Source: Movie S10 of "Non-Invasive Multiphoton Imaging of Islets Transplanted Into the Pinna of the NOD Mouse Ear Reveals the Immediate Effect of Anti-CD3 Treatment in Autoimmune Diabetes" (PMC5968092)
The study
The authors graft pancreatic islets into the ear pinna of mice, including NOD mice (a model of autoimmune type 1 diabetes), so that immune cells in the islets can be filmed through the skin. They use this to test what a non-Fc-receptor-binding (aglycosyl) anti-CD3 antibody does to islet-infiltrating T cells, and also film islets in the native pancreas for comparison.

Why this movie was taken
It is the baseline recording, before any antibody, of an infiltrated islet in the pancreas of a living, anaesthetised NOD-hCD2-GFP mouse (12 weeks old). The pancreas was externalised, held under a cover slip at 37°C and imaged by multiphoton microscopy. T cells are green (GFP), blood vessels are red (Q-dots injected i.v.), and collagen is the second harmonic signal (blue in the caption, greyish white in the frames). Single panel; each frame is a view of a Z-stack (2 µm steps, about 54–67 µm deep), one every 40 s for about 59 min. Scale bar 50 µm; clock under it.

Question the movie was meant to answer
How do T cells in an infiltrated islet of the native pancreas behave before treatment, including whether, how fast and how far they move?

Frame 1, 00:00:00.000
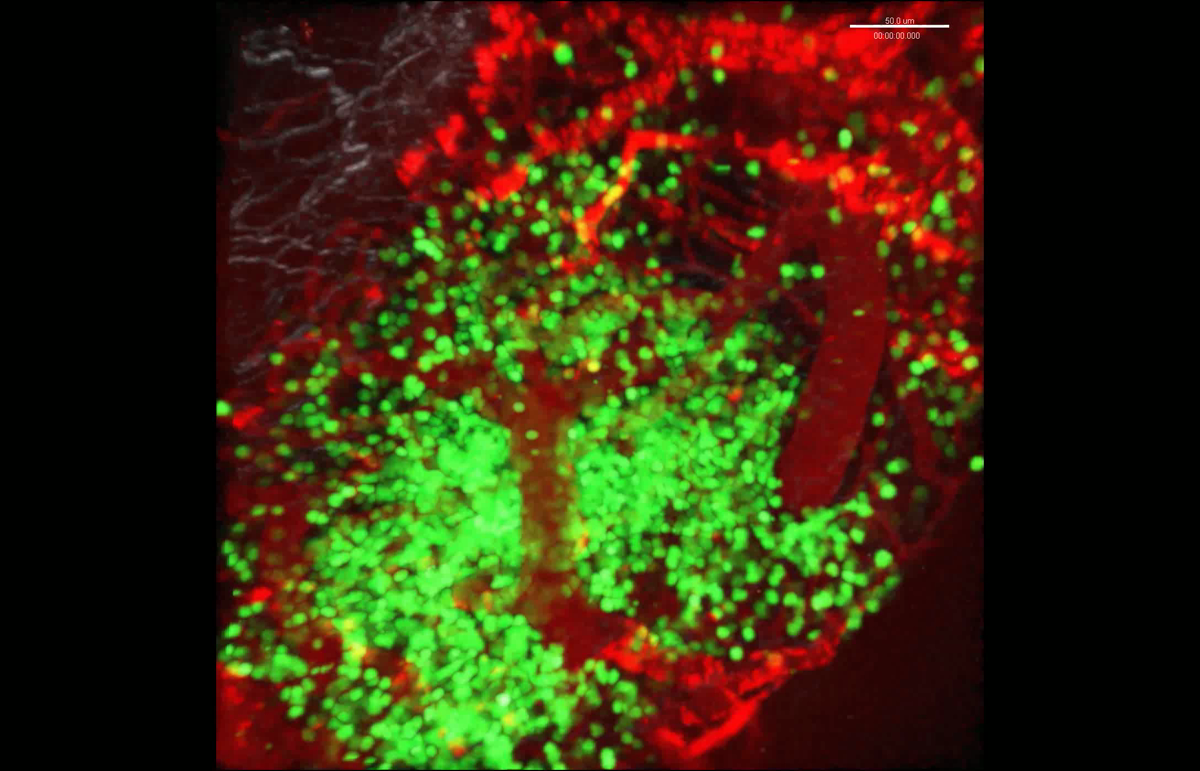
This islet is under autoimmune attack: in NOD mice, T cells that recognise beta-cell antigens leave the blood, gather around and within islets, and by about 12 weeks often form dense infiltrates while many animals are still not diabetic. Here hundreds of GFP-positive T cells pack almost shoulder to shoulder around a vessel roughly 25–30 µm wide, then thin out to scattered cells toward the surrounding tissue, so the insulitis is already advanced. The endocrine cells are unlabelled, so the frame cannot show how many beta cells survive or whether T cells touch them.

Q-dots fill the central vessel and a wider one beside the infiltrate, probably venules, through which T cells could enter. The intensely Q-dot-labelled patches at the margin may be dense capillaries or phagocytes that have taken up the dots. Collagen fibres lie mainly in connective tissue outside the infiltrate.

Most T cells look compact and rounded, about 7–8 µm across, but one projected stack cannot tell arrested cells from crawling ones. T cells searching for antigen usually keep moving, whereas stable antigen contacts slow or stop them. The recording will test which behaviour dominates here before anti-CD3, and whether crowded and sparse regions differ.

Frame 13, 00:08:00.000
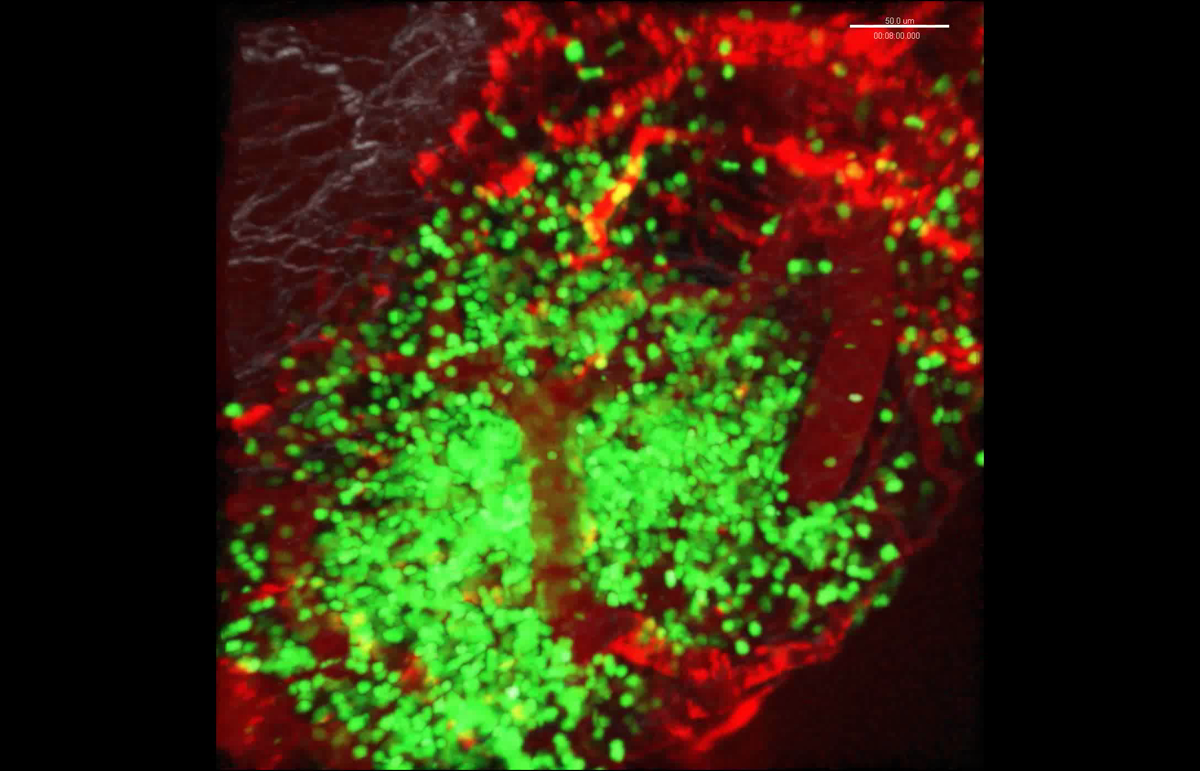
Most of the T cells that can be followed are staying where they are, which suggests that local contacts or confinement hold them in the infiltrate. Vessels, collagen and T cells shift together by about 4–5 µm, so this is tissue drift rather than crawling. Relative to these landmarks, roughly three quarters of the resolvable cells can be followed for the whole 8 minutes, and their median net displacement is only about 1 µm. T cells searching lymph nodes at more than 10 µm/min (PMC4865483) would have scattered. Antigen contacts on beta cells or antigen-presenting cells could cause this arrest, but so could adhesion, lack of chemokine cues or crowding. Crowding explains the sparse border poorly, because cells there stay put as firmly as in the core.

One exception lies at the outer margin. Between 03:20 and 04:00, a bright T cell vanishes about 20 µm from a large round GFP-positive cell, while an elongated one appears beside that large cell, in line with a thin Q-dot-labelled strand. If it is the same cell, about 30 µm/min is too fast for ordinary crawling, so it was probably carried along a capillary and lodged.

In the wide vessel, GFP-positive cells change position or identity between frames, as expected for cells carried by flow. Perfusion continues, and no cell can be seen crossing the vessel wall.

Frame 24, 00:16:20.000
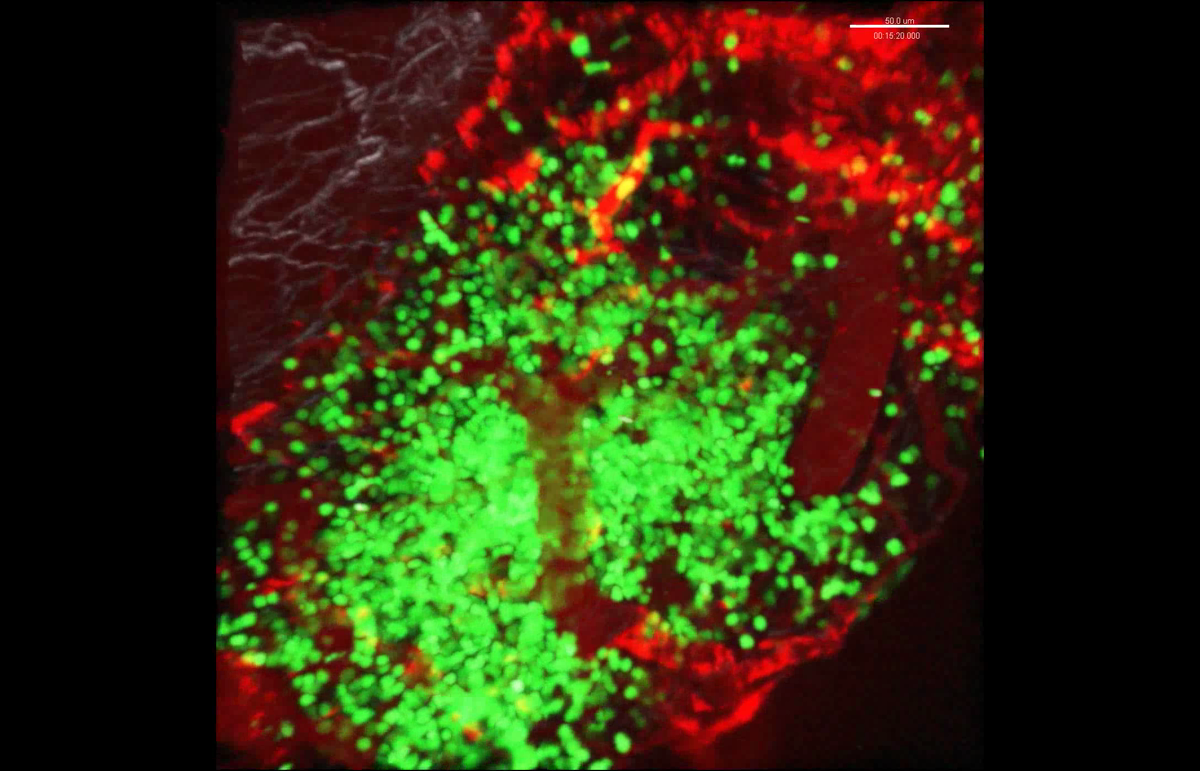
Most trackable T cells remain held in place, and with over 15 minutes now recorded on the frame's own clock, a brief pause becomes a less likely explanation. After subtracting another 3–4 µm of tissue drift, the pair beside the wide vessel and the chain of cells at the sparse border keep their spacing. Their net speed is therefore well below 1 µm/min, although wobbling in place would not show up in this measure.

Arrest is not universal. Near the end of the wide vessel closest to that pair, a single T cell that had hardly moved during the first 8 minutes sets off and covers about 27 µm between 08:00 and 13:20. It stretches as it goes, at about 5 µm/min, then backs up 7–9 µm along the same line. A stretching, reversing cell is crawling rather than being carried, so motility is possible here and immobility is not simply damage or cooling. The return along one line suggests a guiding fibre or vessel wall, though none is resolved. The arrested cells are probably restrained locally, by antigen contacts or adhesion, but neither is visible.

Brief GFP-positive streaks in single frames are probably blood-borne cells; no entry into tissue can be followed.

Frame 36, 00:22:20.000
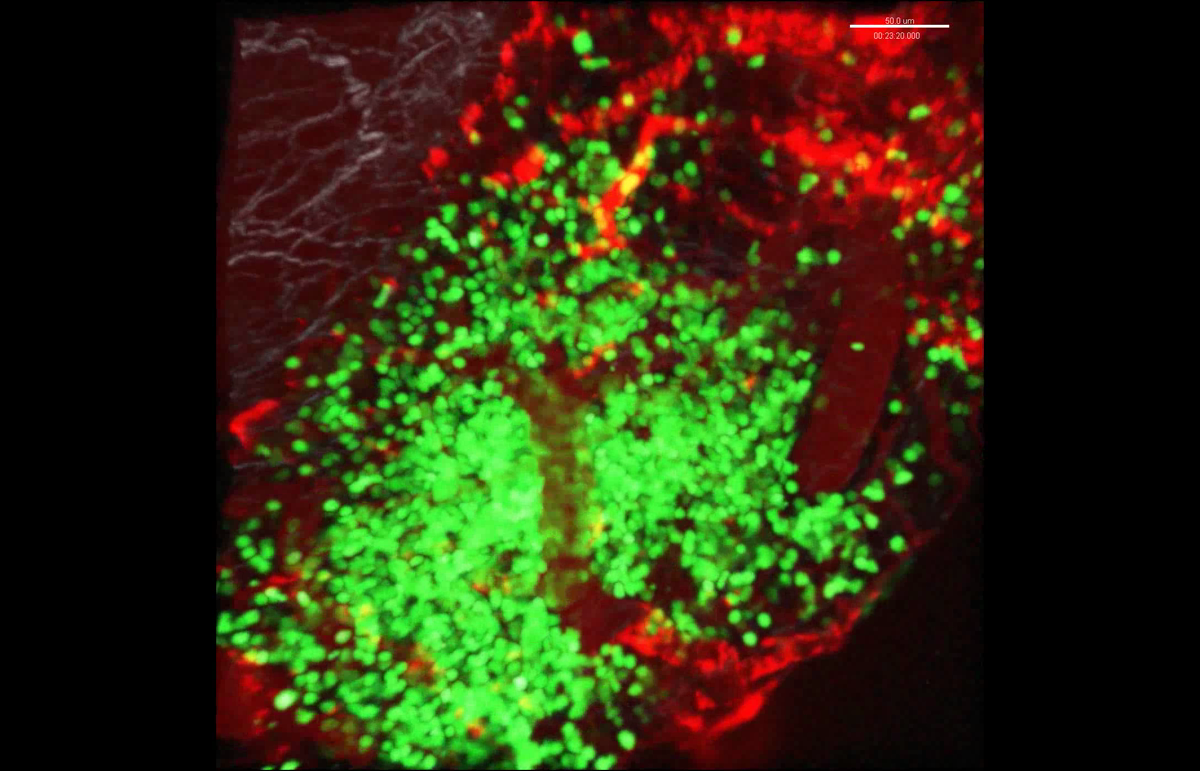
The infiltrate still behaves as a held population, but the first signs of unrest appear in the sparse cap around the narrow, intensely Q-dot-labelled vessel. The frame clock runs from 15:20 to 23:20, and after subtracting about 2–3 µm of shared tissue drift, the T-cell pair beside the wide vessel and most border and core cells remain in place to within a few micrometres. In the cap, more T cells change shape or shift than before, while the core is almost unchanged. Restraint is therefore lasting but perhaps weaker where packing is loose.

T cells overlapping the narrow vessel also stay put. They could be adhering to endothelium or lying beside it, because the projection cannot separate the two.

Several unusually bright cells appear abruptly near this vessel from about 18:40. Some stretch and slide for a few frames before vanishing, whereas one that arrives at 21:20 is still fixed in the same place at 23:20. Sudden arrival followed by arrest would fit blood-borne cells lodging in small vessels; in infiltrated NOD islets, T cells are known to arrest in the islet vasculature before extravasating (PMC6365440). A change of depth could look similar. Different cells still pass through the wide vessel, so perfusion continues.

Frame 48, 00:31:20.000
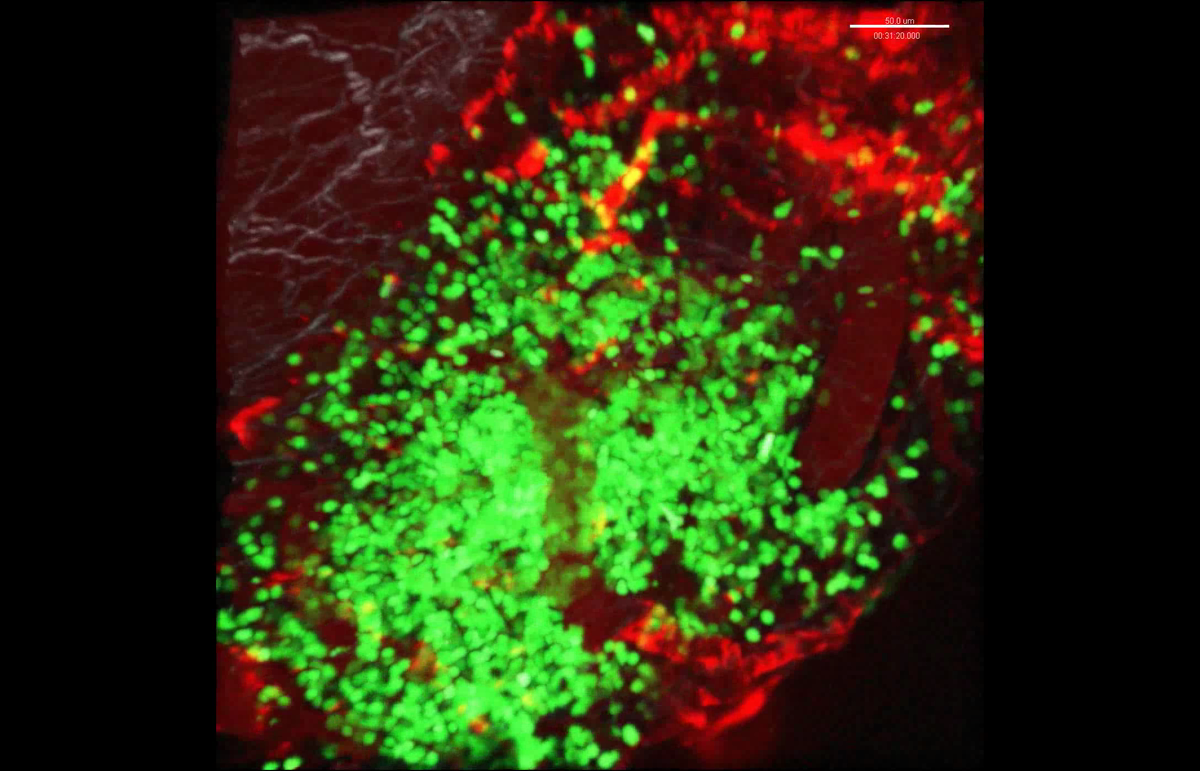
Local restraint still dominates the infiltrate more than 31 minutes into the recording, yet movement is spreading at its margins. After about 2 µm of shared drift is allowed for, the pair beside the wide vessel and most cells in the core and along the border have kept their places. The bright cell that arrived near the narrow vessel at 21:20 also stays fixed, now for ten minutes, as do the GFP-positive cells overlapping that vessel. In the cap around it, however, more T cells now change shape or shift than a quarter of an hour ago.

The T cell that crawled near the end of the wide vessel, after lingering at the far end of its route, travels back over the same 23–25 µm between about 26:40 and 31:20, at about 5 µm/min. A two-way trip along one line suggests a guiding structure rather than a random search.

At the infiltrate's edge beside the wide vessel, an unusually bright, elongated cell appears abruptly at 28:40 and travels about 12 µm along its long axis in under 3 minutes. That 4–5 µm/min is far slower than bulk flow. Its brightness matches cells in the vessel lumen, so it could be crawling inside a capillary too faint to see. Cells in the wide vessel keep changing, so perfusion continues.

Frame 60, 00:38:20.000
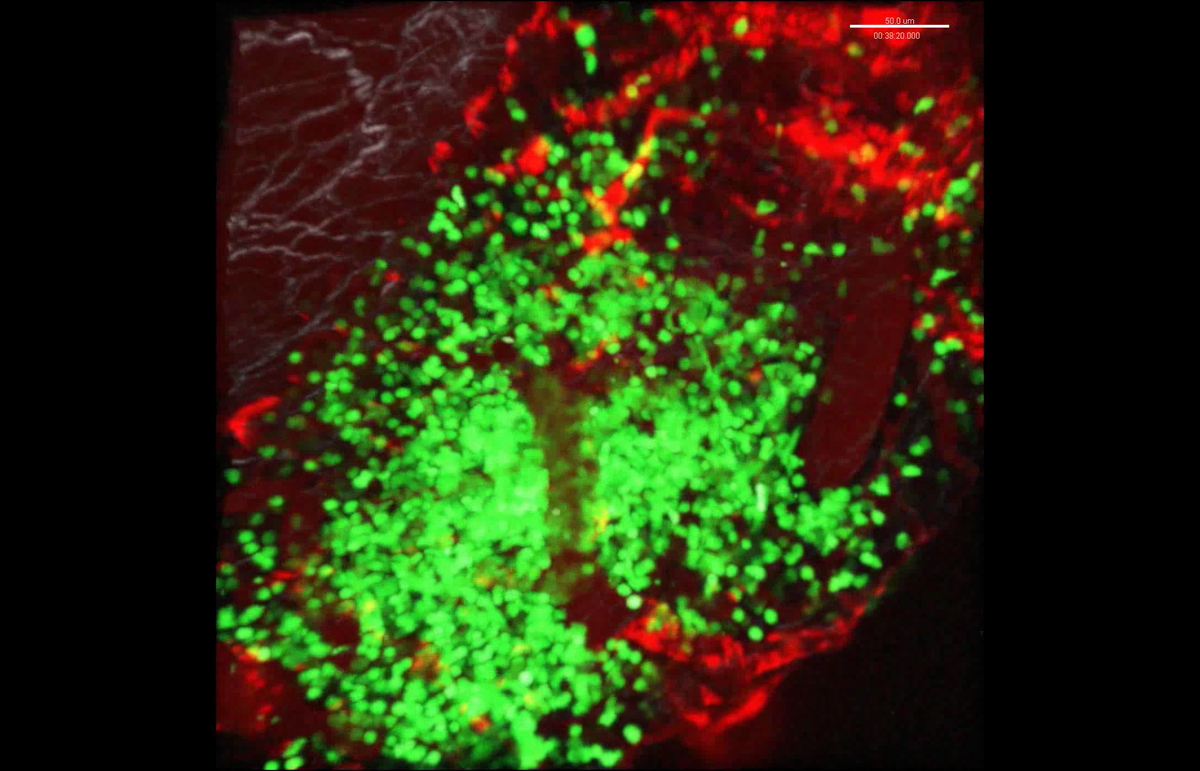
Restraint still holds most of the infiltrate by 39:20 on the frame's clock, but movers now work several parts of its surroundings. The bright, elongated cell at the edge near the wide vessel has advanced nearly 30 µm in 8 minutes, aligned roughly with its long axis and without an obvious pause. That is about 3.5 µm/min, while landmarks drift only 1–2 µm and neighbouring cells keep their places. Its smooth route suggests guidance by matrix, endothelium or an unseen capillary.

On the far side of the wide vessel, a different kind of mover enters at about 36:40. This T cell has the ordinary brightness of its stationary neighbours, changes outline in every frame and heads toward the vessel at about 7 µm/min, as expected for amoeboid crawling. Motility is therefore not lost in general; the held cells are probably restrained by local contacts, adhesion or packing.

At the opposite border, a T cell that had overlapped a Q-dot-labelled spot stretches, slides off it from about 37:20 and crawls away, so some associations are temporary. A bright, round cell near the lower end of the central vessel appears by 33:20 and then remains, perhaps lodged in a small vessel.

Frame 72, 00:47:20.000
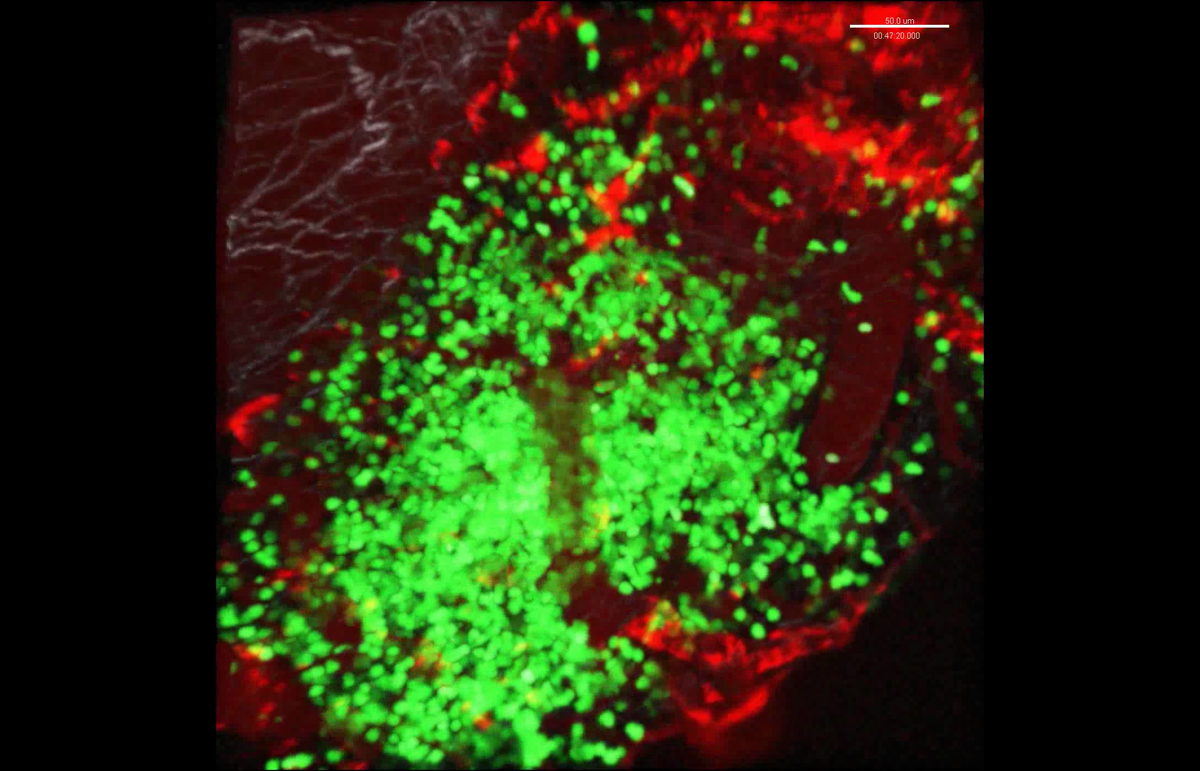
Most of the infiltrate is still held in place, while one T cell gives the clearest view yet of crawling in this tissue. It arrives from the far side of the wide vessel, overlaps the vessel from about 42:00 and covers some 40 µm by 43:20 at 9–10 µm/min, changing outline in every frame. It then slows sharply and reshapes within a few micrometres until about 46:40. It moves across the direction of the vessel and far too slowly for flow, so it is crawling on the endothelium or over or under the vessel; the projection cannot tell which. A fainter T cell crosses the other way at about 3 µm/min, so no single current carries them. Smaller cells in the lumen still change from frame to frame, so blood flows.

Along the infiltrate's edge, the bright cell stops at about 42:00 and becomes bent. At 45:20 a second elongated bright cell appears behind it and follows the same route at 4–5 µm/min, so at least two cells share one path, perhaps a capillary. The round cell near the central vessel's lower end is gone by 44:00, fitting temporary lodging.

In the cap around the narrow vessel, many T cells are now elongated and shifting, whereas the core barely changes.

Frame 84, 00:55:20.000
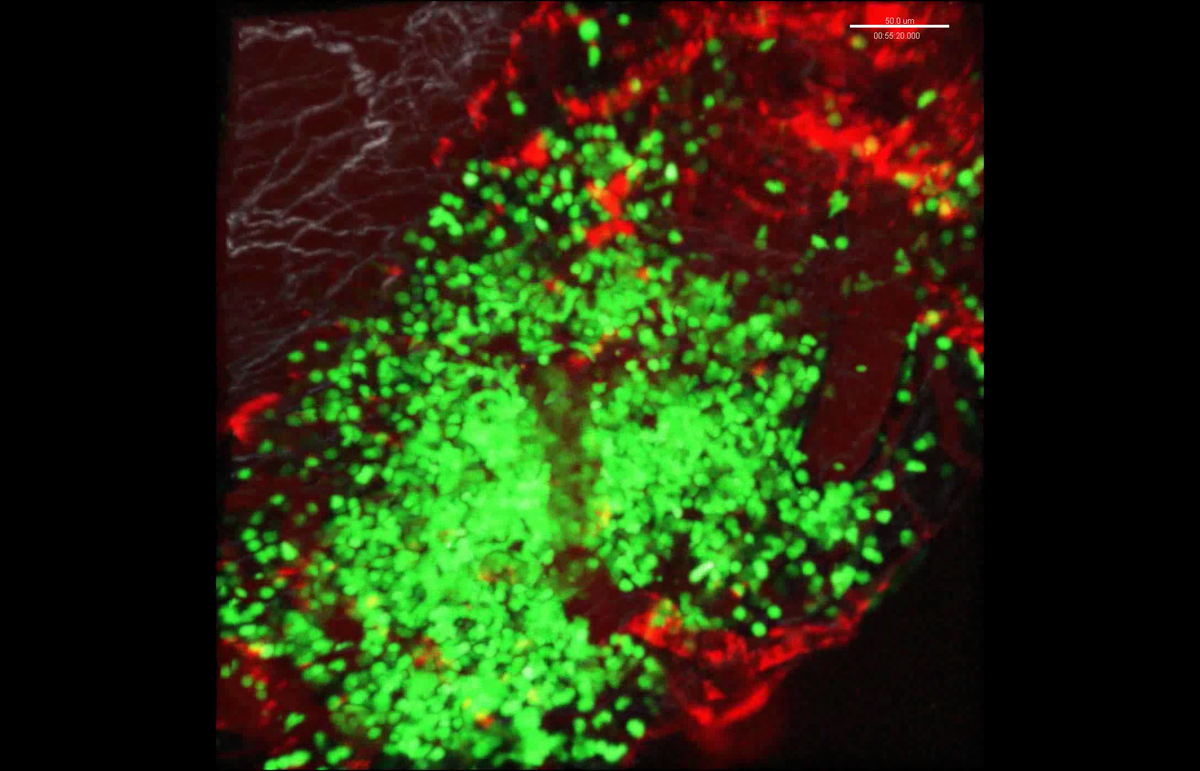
Most T cells remain restrained at 55 minutes, but crawling is now widespread around the infiltrate. Landmarks drift only about 1 µm, and the recognisable border pairs still hold their spacing. The T cell that paused over the wide vessel sets off again, travels some 40 µm to the near side by 54:00 and slips past the stationary pair without stopping. Beyond the far side of the vessel, several more T cells stretch and crawl along its flank, as diabetogenic T cells do along blood vessels in other pancreas recordings (PMC5990596).

At the infiltrate's edge, the branched shape proves to be two bright cells: they separate at about 49:20. One takes one arm and is lost by 50:40; the other glides about 28 µm along the other arm in 6 minutes, at 4–5 µm/min. Successive cells reaching the same fork fit a branching capillary better than random wandering in tissue, though no lumen is resolved.

Another bright cell near the narrow vessel moves about 12 µm in 40 seconds, then holds almost still. At about 54:00, several round bright cells flash up beside the opposite border and are gone in the next frames, consistent with cells carried by blood. No wall crossing is visible.

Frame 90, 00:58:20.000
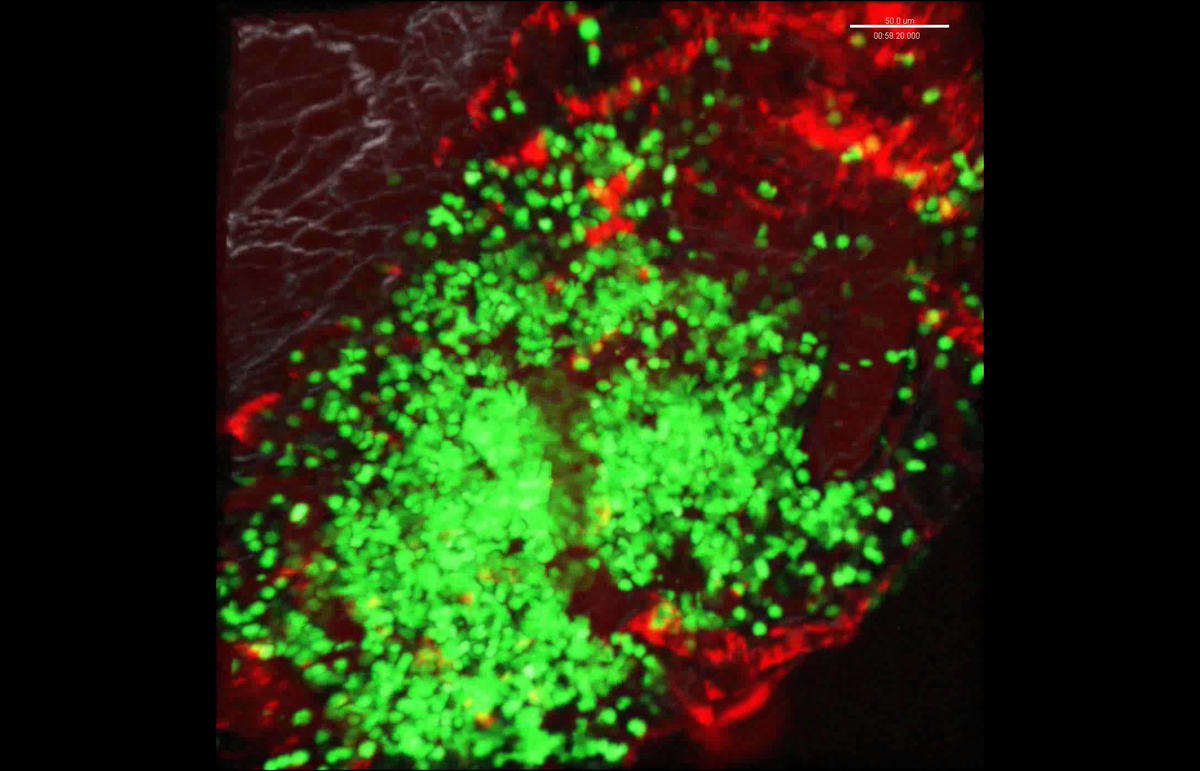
The infiltrate ends the hour still held in its core, but its cap and borders are clearly more mobile than at the start. Border pairs keep their spacing and most core cells stay put, while in the sparse cap and at the margins many T cells stretch, shuffle or crawl. Since landmarks hardly drift in these last 4 minutes, the movement belongs to the cells. Loosening of restraint or renewed guidance cues could explain the spread, but so could warming or irritation of the exposed pancreas.

A bright cell on the outer margin, far from the wide vessel, advances about 20 µm by the frame's own clock of 59:20. It moves at about 5 µm/min while elongating and shortening, so movement is not confined to the wide vessel's side. It is as bright as cells in the blood, and may be travelling in a small vessel.

The T cell that crossed the wide vessel continues beyond the stationary pair, still reshaping. The glider at the infiltrate's edge is gone by 56:00; at its former pace it would have gone only about 3 µm further, so it probably left the imaged depth or was released into capillary flow. Fresh GFP-positive cells in the wide vessel show that perfusion lasts to the end.

